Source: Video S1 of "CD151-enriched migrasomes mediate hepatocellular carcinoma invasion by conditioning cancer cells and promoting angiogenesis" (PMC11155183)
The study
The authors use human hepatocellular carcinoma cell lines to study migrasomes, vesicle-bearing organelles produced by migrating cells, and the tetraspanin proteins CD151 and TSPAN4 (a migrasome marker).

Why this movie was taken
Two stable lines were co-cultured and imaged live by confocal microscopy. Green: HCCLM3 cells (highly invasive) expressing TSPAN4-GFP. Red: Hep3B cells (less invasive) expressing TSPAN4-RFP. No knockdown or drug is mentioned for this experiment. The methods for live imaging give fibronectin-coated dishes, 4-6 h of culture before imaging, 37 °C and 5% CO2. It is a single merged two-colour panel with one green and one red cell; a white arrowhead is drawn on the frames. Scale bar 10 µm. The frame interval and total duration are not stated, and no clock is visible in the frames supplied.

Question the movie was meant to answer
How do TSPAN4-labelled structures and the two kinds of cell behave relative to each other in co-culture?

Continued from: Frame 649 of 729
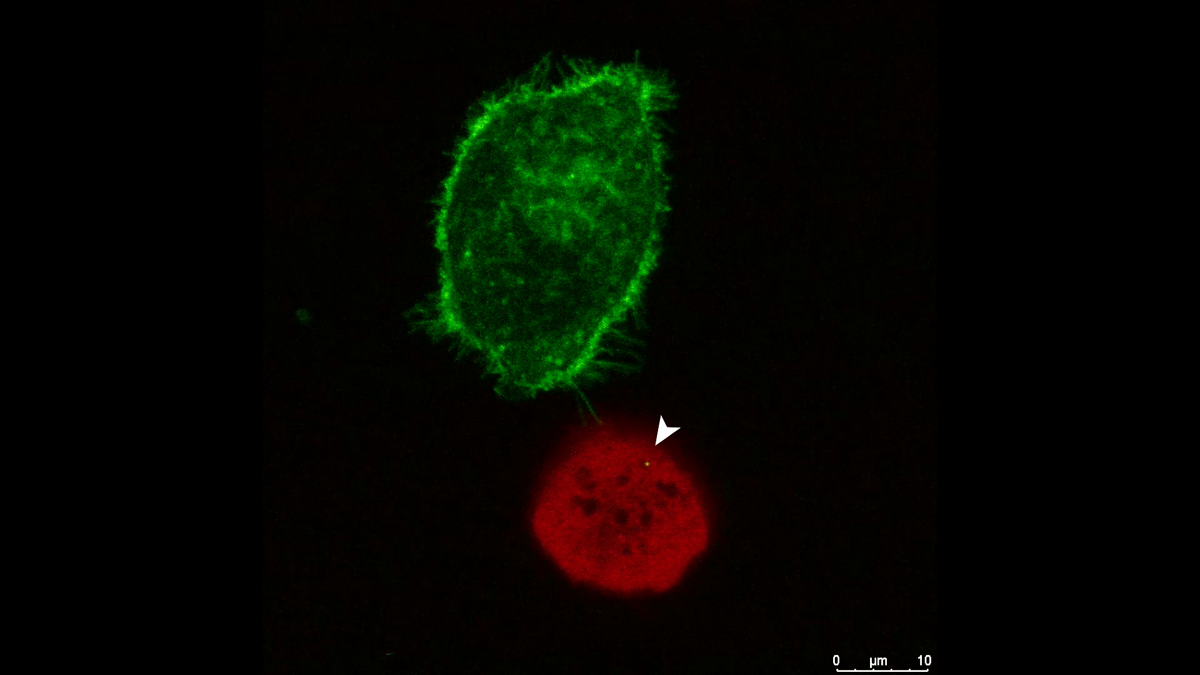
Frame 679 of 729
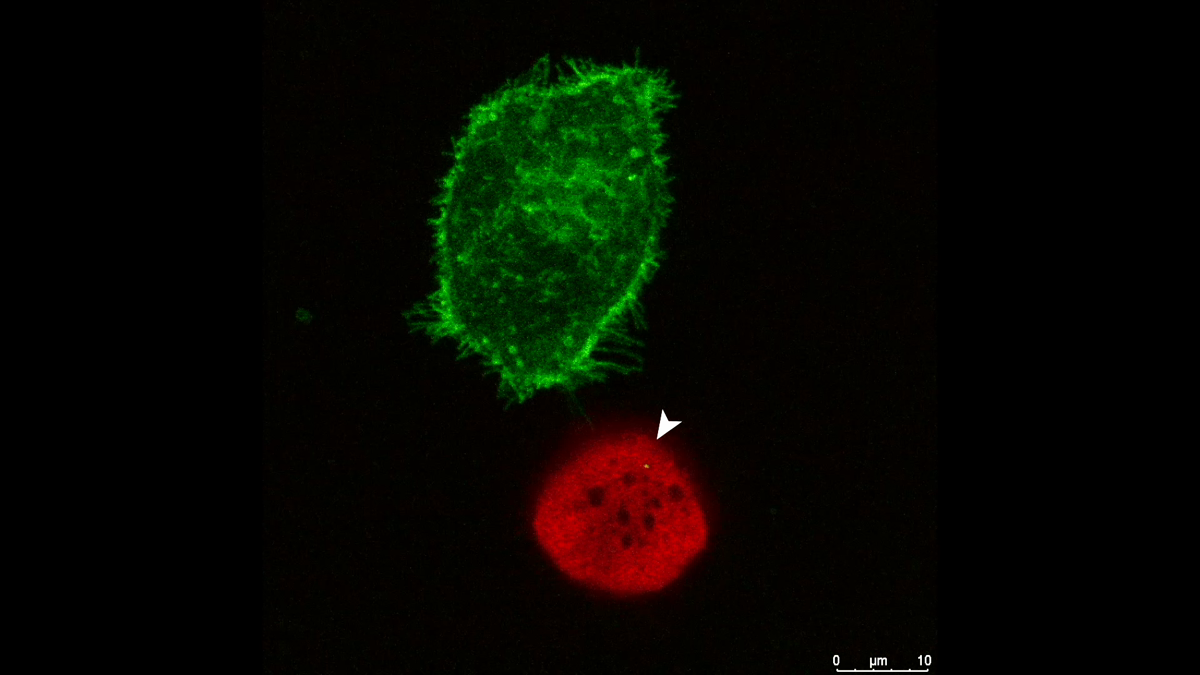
The Hep3B cell retains its candidate TSPAN4-GFP punctum through another optical shift. The punctum makes small back-and-forth moves of 0.4-0.6 µm that leave it only about 0.3 µm from where it began, with no sustained inward travel, while the dark gaps around it come to look larger and rounder. It lies in a section that cuts through these gaps, which slightly favours an intracellular vesicle, perhaps an early endosome held near the cortex. Axial blur still allows a particle stuck to the surface, and uptake remains unshown.

In the HCCLM3 cell, internal membranes sharpen into a network, and round TSPAN4 vesicles become clearer near the contact-side margin and flank. Both cells also brighten by about a fifth in the same view, so focus or image brightness explains this better than a burst of endosome arrival.

Both processes grow faint until one dim shaft is traceable to the Hep3B edge. Its tip is close to where the second process ended, so it may be that process or the first one shifted by about 1 µm. No recoil or swelling indicates breakage or migrasome formation.

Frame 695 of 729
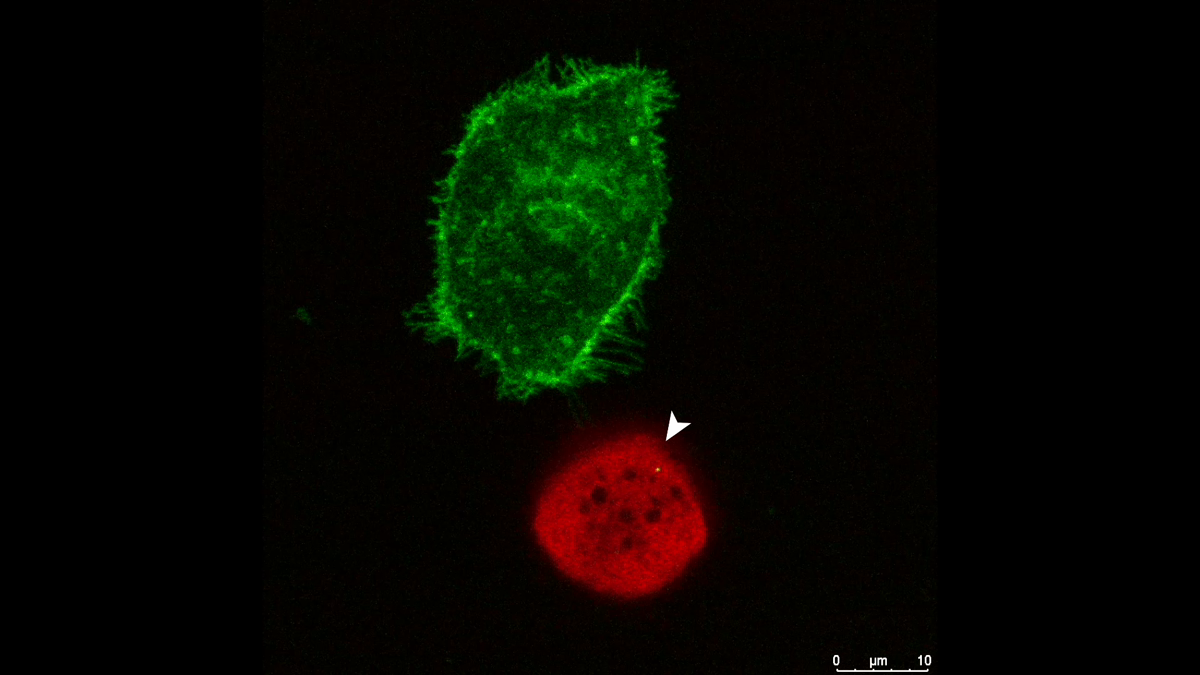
The Hep3B cell moves its candidate TSPAN4-GFP punctum farther than in the last few intervals: about 1.3 µm between one view and the next, mostly sideways beneath the edge and away from the tether. Neighbouring dark gaps shift only about 0.4 µm, so whole-cell drift does not explain it. A motor-driven run of an early endosome would fit, and it loosens the earlier idea of tight confinement. A particle sliding on the surface remains possible, and there is still no sustained inward travel.

The HCCLM3 cell again shows two faint, nearly parallel processes reaching toward the Hep3B edge, so the one that went missing had left focus rather than broken. Neither bears a migrasome-like swelling. Several round TSPAN4 vesicles near the contact-side margin fade as the curved membrane near the nucleus reappears, and a bright vesicle stands out by the far flank. With only one new view, vesicle traffic and a small focus shift cannot be told apart here.

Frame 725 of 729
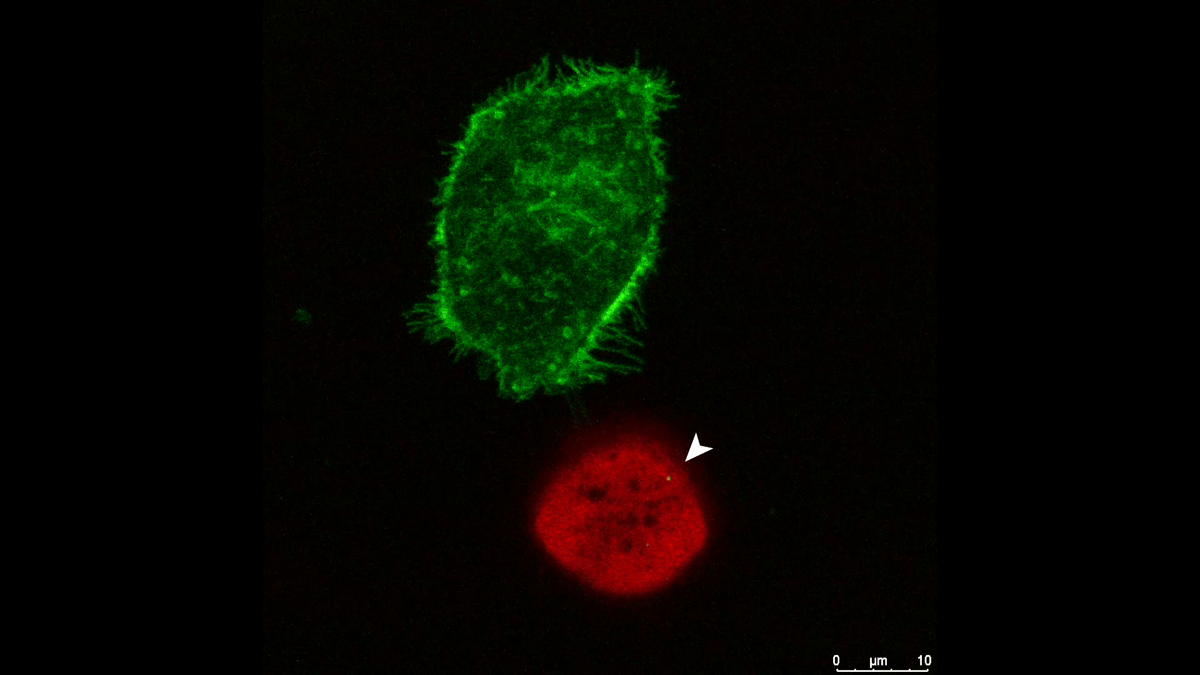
The Hep3B cell carries its candidate TSPAN4-GFP punctum farther along the cell margin: after a small return of about 0.5 µm, it lies about 2 µm farther from the tether in the next view. That continues the earlier sideways direction, further weakening tight confinement. Nearby dark gaps shift less, so cell drift alone does not explain it. Intermittent motor-driven transport of an early endosome would fit; a particle sliding on the surface would too. The punctum is slightly dimmer and keeps its distance from the cell centre. A fainter punctum deeper in the cell has no traceable origin.

In the HCCLM3 cell, internal membranes form sharper strands and round vesicles near the contact-side margin become clearer, through focus change or remodelling. A bright TSPAN4 vesicle runs along the flank away from the contact side, about 1.3 µm and then about 1.9 µm in the same direction, dimming as it goes. That sustained direction suits endosome transport.

Two faint processes still reach toward the Hep3B edge, without migrasome-like swelling. Near the movie's end, sustained contact is well supported, whereas release, uptake and the punctum's HCCLM3 origin remain unshown.

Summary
TSPAN4 is a tetraspanin that concentrates in membrane microdomains, and in other migrating cells it helps retraction fibres swell into migrasomes. Here the HCCLM3 cell carries it on a plasma membrane full of spikes and in round vesicles, probably endosomes and lysosomes. A free ring-like TSPAN4 body about 1.5 µm wide lies some 10 µm from the cell throughout; it has migrasome size, but its formation was not seen. No clock is shown, so times are frame numbers. The file holds about 48 distinct images, each shown for about 15 frames, so steps do not report speeds, and frames 141-166 probably belong before 59. From frame 1 the cell holds a thin process about 8 µm long, with a bulbous tip, against the Hep3B edge. The tether bends and kinks (111-133), shows a separate punctum at its far end (167), and shortens to about 4 µm by 351. A punctum lies beyond its tip at a widening distance (301-351), then is lost. A second process reaches the Hep3B edge after about 403, and both have bright tips that fade (433-507). A punctum appears at the Hep3B rim (463-500), drops out, and is probably the one that brightens 1.5-2 µm inside the edge by 583-597. It persists to 725, first confined, then moving sideways along the margin. Neither cell migrates, and focus shifts explain many apparent vesicle changes.

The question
The movie answers the question partly. It clearly shows a non-migrating HCCLM3 cell keeping one or two TSPAN4-bearing processes in apparent contact with Hep3B (frames 1, 167, 481, 597; fainter at 725). TSPAN4-rich endings form at the contact, and the punctum beyond the tip (301-351) is the nearest thing to pinching-off, but an out-of-focus link cannot be excluded. The margin punctum (463-725) is a persistent candidate for transferred membrane, apparently moving inward from the rim before 597. Its path from a process was not traced, its identity across frames 507-567 is inferred, and a single optical section cannot separate uptake from surface attachment. Weak deep GFP puncta were present in Hep3B from frame 1, so not all such signal need come from contacts seen here. Transfer from HCCLM3 to Hep3B is therefore plausible but unproven. Hep3B shows no reciprocal process and no definite response.

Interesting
First, the tether tip slides about 1 µm along the Hep3B edge (259, 649). This may reflect a mobile cell-cell adhesion; I am moderately confident, because a tilted tether crossing focus could look similar. Fast z-stacks with a Hep3B membrane dye, then blocking candidate integrins or cadherins, would test it.

Second, a bright HCCLM3 vesicle travels beneath the cortex to the spiky margin and then back inward (481-633). Bidirectional motor transport of a TSPAN4 endosome is likely, since the vesicle can be followed from image to image, but its speed is not measurable. Rab markers, faster imaging, and nocodazole or dynein inhibition would test it.

Third, TSPAN4-RFP in Hep3B is diffuse, whereas TSPAN4-GFP in HCCLM3 marks membranes. The fusion may be cleaved, overexpressed or mislocalised, or Hep3B may traffic TSPAN4 differently. The difference is clear, but its cause is not. Immunoblotting for free RFP, swapping the tags, and antibody staining for TSPAN4 would separate these explanations.

